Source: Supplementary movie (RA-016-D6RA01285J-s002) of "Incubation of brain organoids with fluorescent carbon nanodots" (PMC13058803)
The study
The authors grow human cerebral organoids from induced pluripotent stem cells (HW8 line), incubate them for 48 h with blue-fluorescent carbon nanodots (CNDs, 0.5 mg/ml), and test by live confocal imaging and flow cytometry how the CNDs distribute in the tissue and in its cells.

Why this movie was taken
It appears to accompany the LysoTracker co-staining of living organoids (day 28 of culture in the matching still figure; the age in the movie is not stated). Three panels, left to right: CNDs (cyan), LysoTracker Deep Red, a live dye for lysosomes (magenta), and the merge. No fixation was used, and the two channels were scanned one after the other, so they are slightly offset in time. There are 18 frames; the printed clock runs from 00:00 to 01:01 min (read as min:s), about 3.6 s per frame if evenly spaced. Scale bar 10 µm.

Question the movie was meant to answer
Where is the CND signal relative to the LysoTracker signal in living organoid cells, and what, if anything, do the labelled structures do over time?

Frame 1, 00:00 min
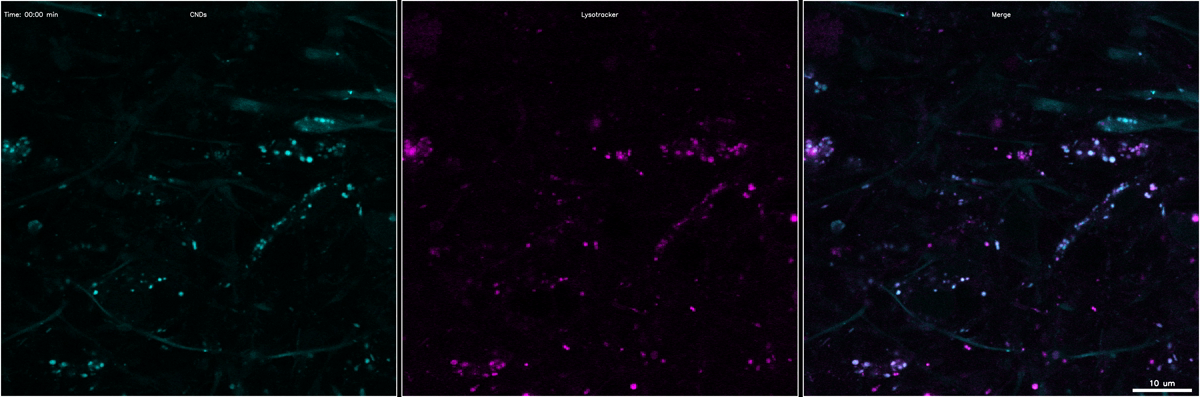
This is living brain-organoid tissue, in which neural progenitors and young neurons pack together and send out thin processes. Such cells normally take up outside material by endocytosis and pass it through endosomes that acidify and fuse with lysosomes, while motors carry these organelles along microtubules. LysoTracker, a weak base, collects wherever the lumen is acidic, so the experiment asks whether carbon nanodots end up in that acidic compartment and whether it is still being transported.

After the 48 h incubation, the cells already hold most of their bright CND signal in vesicles of roughly a micrometre or less. Many of these also carry LysoTracker, including clusters that probably sit in cell bodies and a row of vesicles that probably follows a process, which fits endocytic delivery to late endosomes or lysosomes. The overlap is incomplete: one nearby cluster is almost purely LysoTracker, so some acidic organelles hold little CND. Conversely, a spindle-shaped cell has CND-rich vesicles with little LysoTracker, perhaps because they are poorly acidified or the dye loaded weakly. That cell, a few neighbours and some fibres also glow diffusely, which could be cytosolic CND, leakage through a damaged membrane, or autofluorescence. Sequential scanning could also separate the two labels on a moving vesicle. One frame cannot show transport.

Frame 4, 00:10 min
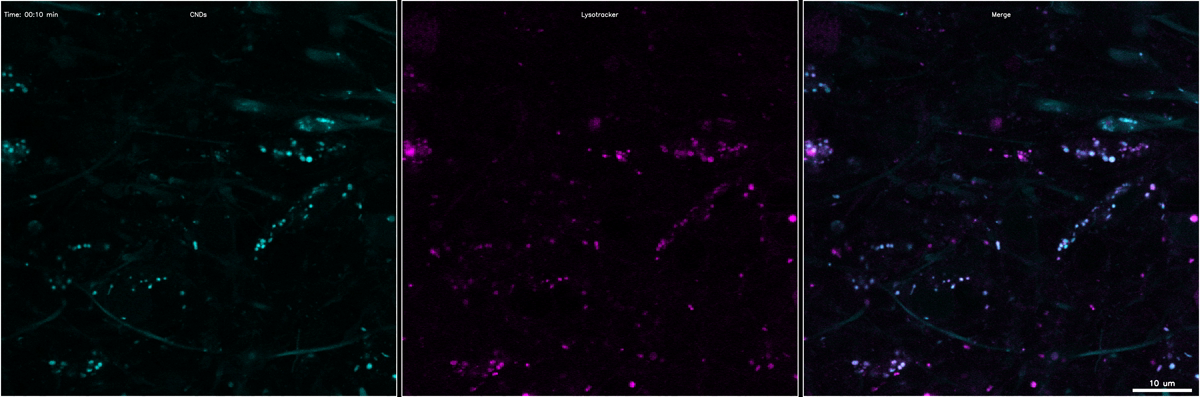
Some CND-loaded organelles are being moved through the tissue while others stay put. Along a thin fibre, one CND vesicle advances about 3 µm, then about 2 µm, in successive intervals and then halts, holding its new position at 00:10. That is roughly 0.5–0.9 µm/s, too fast and directed for free diffusion of such a large organelle and typical of motor transport on microtubules in other neurons. Motor identity and travel toward or away from the soma cannot be read here. The vesicle carries LysoTracker as well as CND, both while it runs and after it stops, so it is probably an acidic late endosome or lysosome already loaded with CND, and the overlap while halted cannot come from scan offset.

Most vesicles in the large clusters hold position, consistent with a settled perinuclear pool. A short row of CND vesicles sharpens and others appear near the end of a different fibre, but this may be vesicles entering the focal plane as well as local transport; new uptake is unlikely within ten seconds.

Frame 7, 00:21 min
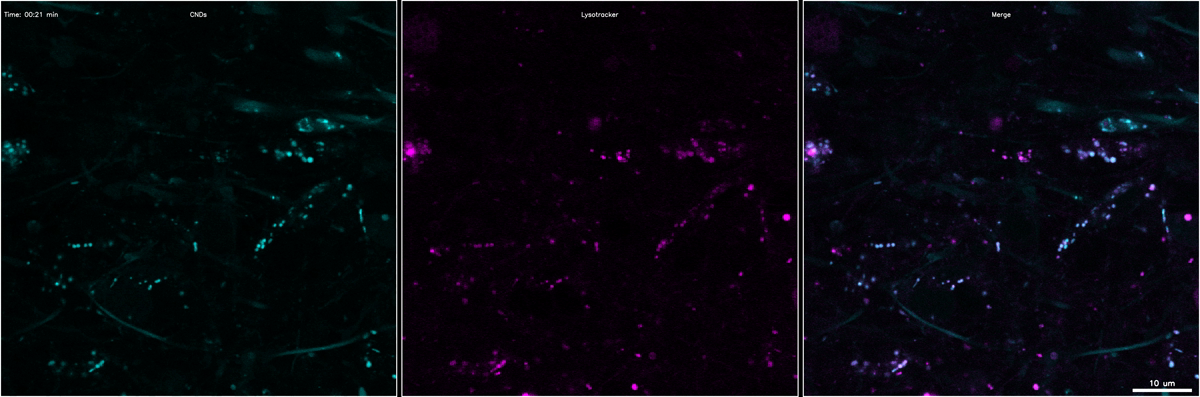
CND cargo can reverse along a fibre while the main stores stay parked. The vesicle that had halted on the thin fibre turns back: by 00:14 it has retraced about 2 µm, by 00:17 nearly 4 µm more, and by 00:21 it lies about 2 µm beyond where it started. This return of about 7 µm at roughly 0.7 µm/s, still with both labels, rules out drift and fits cargo with motors for both directions, as lysosomal vesicles travel both ways in axons of human iPSC-derived neurons (PMC10576257).

Slower transport runs in what is probably a thin process, lying along a faintly glowing rounded cell beside the large vesicle row. CND spots there brighten from 00:10 to 00:17 and by 00:21 form a file about 3–4 µm long. Its front spot, already separate at 00:10, moves ahead about 2 µm, which favours several small carriers travelling in file over one organelle pulled into a tubule. LysoTracker marks much of the file, so this cargo is probably acidic.

A separate vesicle carrying both labels appears between that row and its neighbours at 00:14, shifts just under 1 µm by 00:17 and has almost gone by 00:21; it may have left the focal plane.

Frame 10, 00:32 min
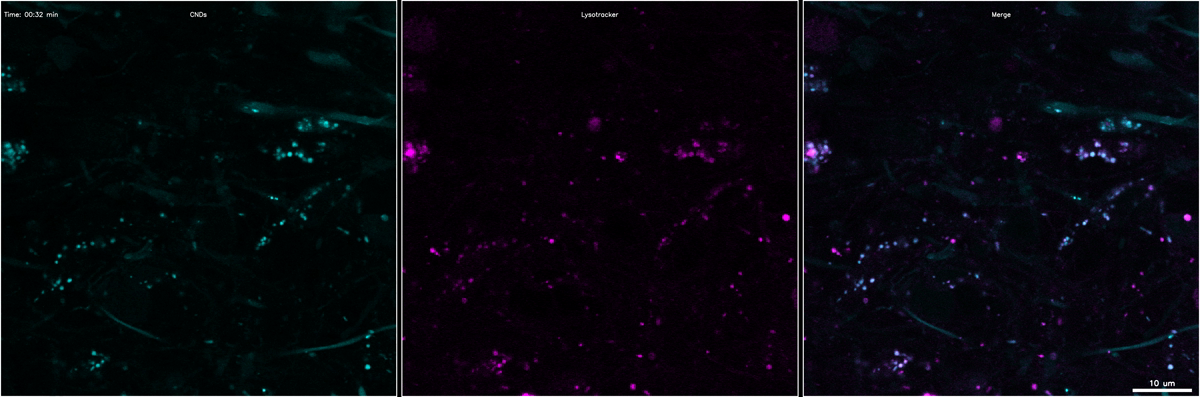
Moving cargo in the process beside the vesicle row now separates while most stores stay parked. The file persists at 00:25, but its leading piece draws ahead by about 1.3 µm and then 0.9 µm by 00:28. It stops by 00:32 about 1 µm from a parked LysoTracker-rich vesicle. This favours small carriers in file over one intact tubule. At roughly 0.3 µm/s it is slower than the earlier runner, as expected of motor-driven cargo that pauses often. The runner itself can no longer be identified on its fibre from 00:25, so it has moved on or left the plane.

Below the row, an elongated vesicle with both labels appears only at 00:25; it could be a fast acidic carrier or one crossing the focal plane. On another fibre, far from the runner's, a CND-rich pair stays parked. Its LysoTracker signal is only about a tenth of its CND signal, and because it does not move, scan offset cannot explain the missing label; it may be poorly acidified.

By 00:32 the trailing part of the file, the row's end, a parked double-labelled vesicle and several clusters dim, while a cluster at the edge of the field brightens in both labels. That is more likely a focal shift than lysosomal emptying.

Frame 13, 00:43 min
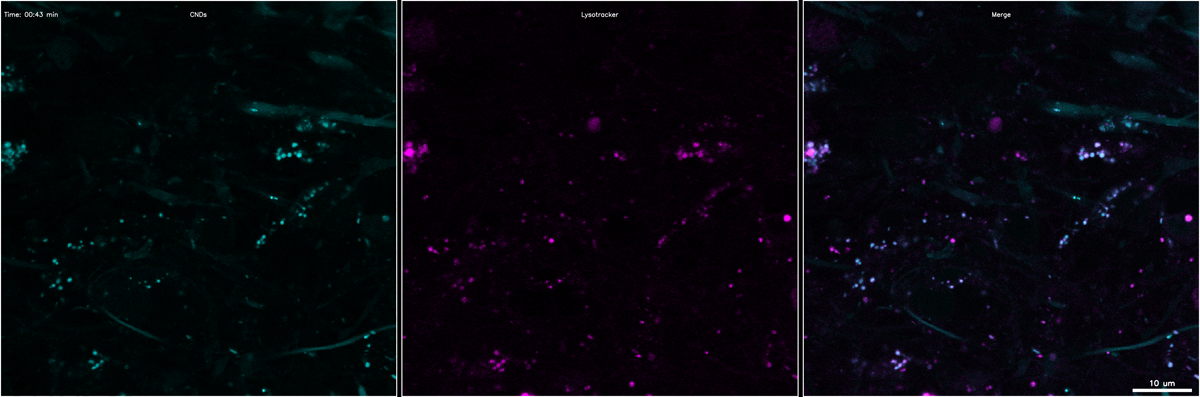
A CND carrier is now making a long directed run. A slender carrier about 2 µm long, probably one that had waited faintly beyond the vesicle row since about 00:21, heads steadily toward the row after 00:32, covering roughly 2–3 µm in each interval, and by 00:43 it appears to have reached the row's side. At about 0.7 µm/s, with no pause during the run, it matches the earlier runner and fits motor transport on microtubules. Its thin end leads and its brighter end trails, suggesting an endosome or lysosome pulled out by motors, though movement during scanning could exaggerate its length. It carries LysoTracker as well as CND, so fast transport includes probably acidic organelles. Whether it fuses with a vesicle there cannot be told.

Near the lower fibres, a second carrier with both labels advances about 1.5 µm, then 2.5 µm, roughly the opposite way. By 00:43 it has halted with its tip against a parked LysoTracker-rich vesicle, their centres about 1 µm apart; the labels stay distinct, so this is contact or close passage, not shown fusion.

The CND-rich pair and main stores remain parked. Brightness changes within clusters probably reflect focus or local jostling, not net transport.

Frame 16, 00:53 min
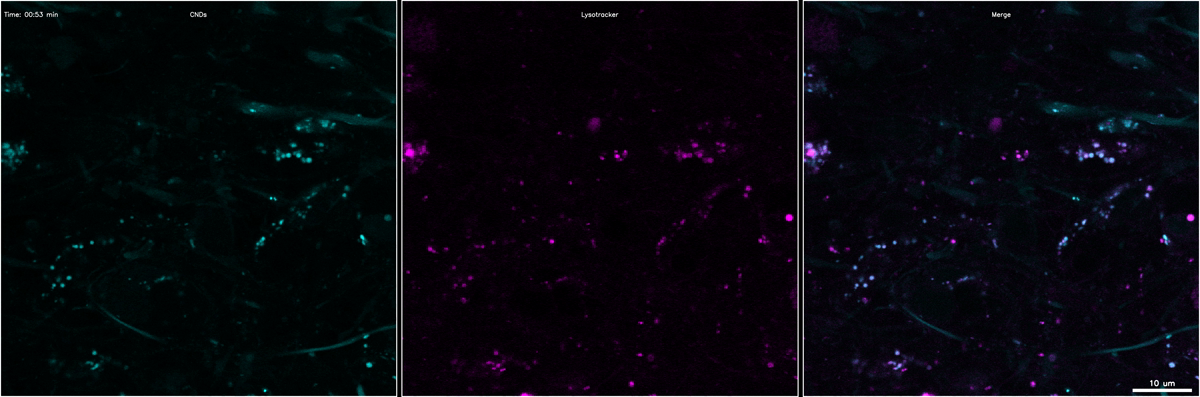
CND-loaded organelles meet acidic ones, and one has already parted again. The carrier that had halted against the LysoTracker-rich vesicle near the lower fibres backs away about 2.3 µm by 00:46 and then shifts only about 1 µm to 00:53. The acidic vesicle stays behind, so that contact was transient.

In the same process that carried the earlier file, a CND carrier sits still until 00:46. By 00:50 a second piece lies about 2 µm ahead of it and the CND signal there has doubled, so another carrier probably joined or came into focus. By 00:53 most of that signal lies beside the parked LysoTracker-rich vesicle, a shift of about 2–3 µm. The double-labelled leader parked there since 00:32 probably moves back slightly to join it. Such meetings can precede endosome-lysosome fusion, but the labels remain in separate neighbouring spots, so this is docking or mere crowding so far.

A LysoTracker-rich, CND-poor organelle moves too: it leaves the lower fibre and advances about 1.4 µm per interval (roughly 0.4 µm/s) until it lies next to another such organelle, so acidic organelles travel with or without much CND.

Beyond the row's end, a double-labelled vesicle dim since 00:32 brightens again in place by 00:50, probably a return of focus. The CND-rich pair holds position.

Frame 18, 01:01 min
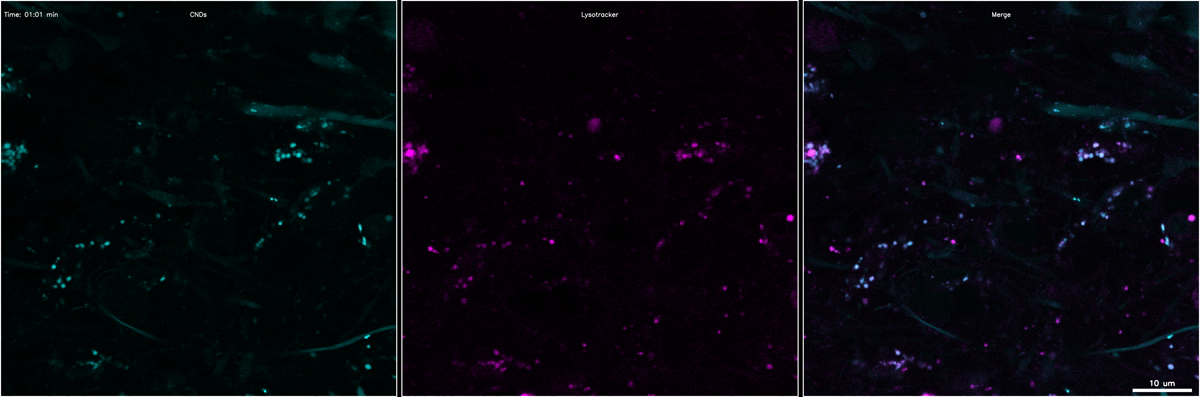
The meeting of CND cargo with an acidic organelle has not become a merger. By 00:57 the CND signal beside the parked LysoTracker-rich vesicle forms a file of slender pieces 3–4 µm long. By 01:01 it is in two groups about 2.5 µm apart, one still against that vesicle and one farther back along the process. The outer piece is probably a new arrival: a faint CND spot lay just beyond it at 00:53, the pieces against the vesicle stay there, and the total CND signal rises. It also shifts toward the vesicle, by about 0.6 µm, between 00:57 and 01:01. It carries some LysoTracker, while the parked vesicle keeps its separate, CND-poor signal, so queueing or transient docking fits better than fusion.

Near the lower fibres, the carrier that had backed away brightens at 00:57 and is gone by 01:01, so it ran on or left the plane. Several clusters, including the spindle cell's neighbours and the LysoTracker-only group, dim together while another cluster brightens, probably a small focal shift. The CND-rich pair and the main stores stay parked. Over this minute, CNDs thus remain largely vesicular, often but not always with LysoTracker, and a mobile minority travels along processes.

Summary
Cells in the living organoid hold most of their bright carbon nanodot (CND) signal in small vesicles, most of them also LysoTracker-positive. This fits endocytosis followed by delivery to acidic late endosomes or lysosomes, but uptake itself happened before the movie. Most of the store stays parked, in clusters that are probably in cell bodies and in rows that probably follow processes. A minority moves. A vesicle with both labels ran along a thin fibre at about 0.5–0.9 µm/s, halted by 00:10, then reversed and ran back about 7 µm by 00:21. Between 00:14 and 00:32 a file of CND cargo lengthened along a process and separated, its leader stopping near a LysoTracker-rich vesicle. From 00:32 to 00:43 a slender carrier with both labels ran toward the vesicle row at about 0.7 µm/s, while another ran up to a LysoTracker-rich vesicle, halted, and backed away by 00:46. These directed, stop-and-go and reversing movements fit motor transport on microtubules, although neither was labelled. By 00:53 CND cargo lay against the LysoTracker-rich vesicle in the process and by 01:01 more had queued behind it, but the labels were still separate, so no fusion was shown. Focus also shifted, so joint dimming is not evidence of emptying.

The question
The movie answers this partly. In this plane about eight in ten bright CND spots carry LysoTracker, at 00:00 and still at 01:01, against about one in ten expected by chance. The overlap is incomplete: the CND-rich pair parked on a fibre (00:32–01:01) carries little LysoTracker, while a neighbouring cluster is almost purely LysoTracker. Over time most labelled organelles hold position while some travel along processes, sometimes in both directions (00:00–00:21, 00:14–00:32, 00:32–00:46, 00:46–00:57). Sequential scanning blurs overlap for moving vesicles, but not for parked ones. One plane and one minute cannot give the fraction for the whole tissue, the route of uptake or the CNDs' later fate, and LysoTracker reports acidity rather than lysosomal identity.

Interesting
First, stable vesicles rich in CND but poor in LysoTracker could be early endosomes, or lysosomes that the CNDs have de-acidified. I am confident they exist but unsure of the cause. In MCF-7 cells CNDs left lysosomal cathepsin activity intact (PMC11780158), which argues against general de-acidification. Rab5 and LAMP1 reporters, a ratiometric pH probe and CND-free controls would separate these options.

Second, CND cargo met acidic vesicles twice without visible mixing: one carrier parted again within one interval (00:43–00:46), the other stayed while further cargo arrived behind it (00:53–01:01). This could be transient docking, motors pulling in opposite directions, or mere crowding. Confidence is low from two events. Faster, simultaneous two-channel volume imaging with labelled LAMP1 would test it, and nocodazole would show whether the movement needs microtubules.

Third, the spindle-shaped cell and some fibres glow diffusely in the CND channel. This could be CND escaped into the cytosol, as was suggested for a weak cell-wide signal in MCF-7 cells (PMC11780158), CND bound to surfaces, or autofluorescence. The glow is clear but its origin is not. Untreated organoids, spectral or lifetime imaging, a galectin-3 reporter for damaged endosomes and a viability dye would help.

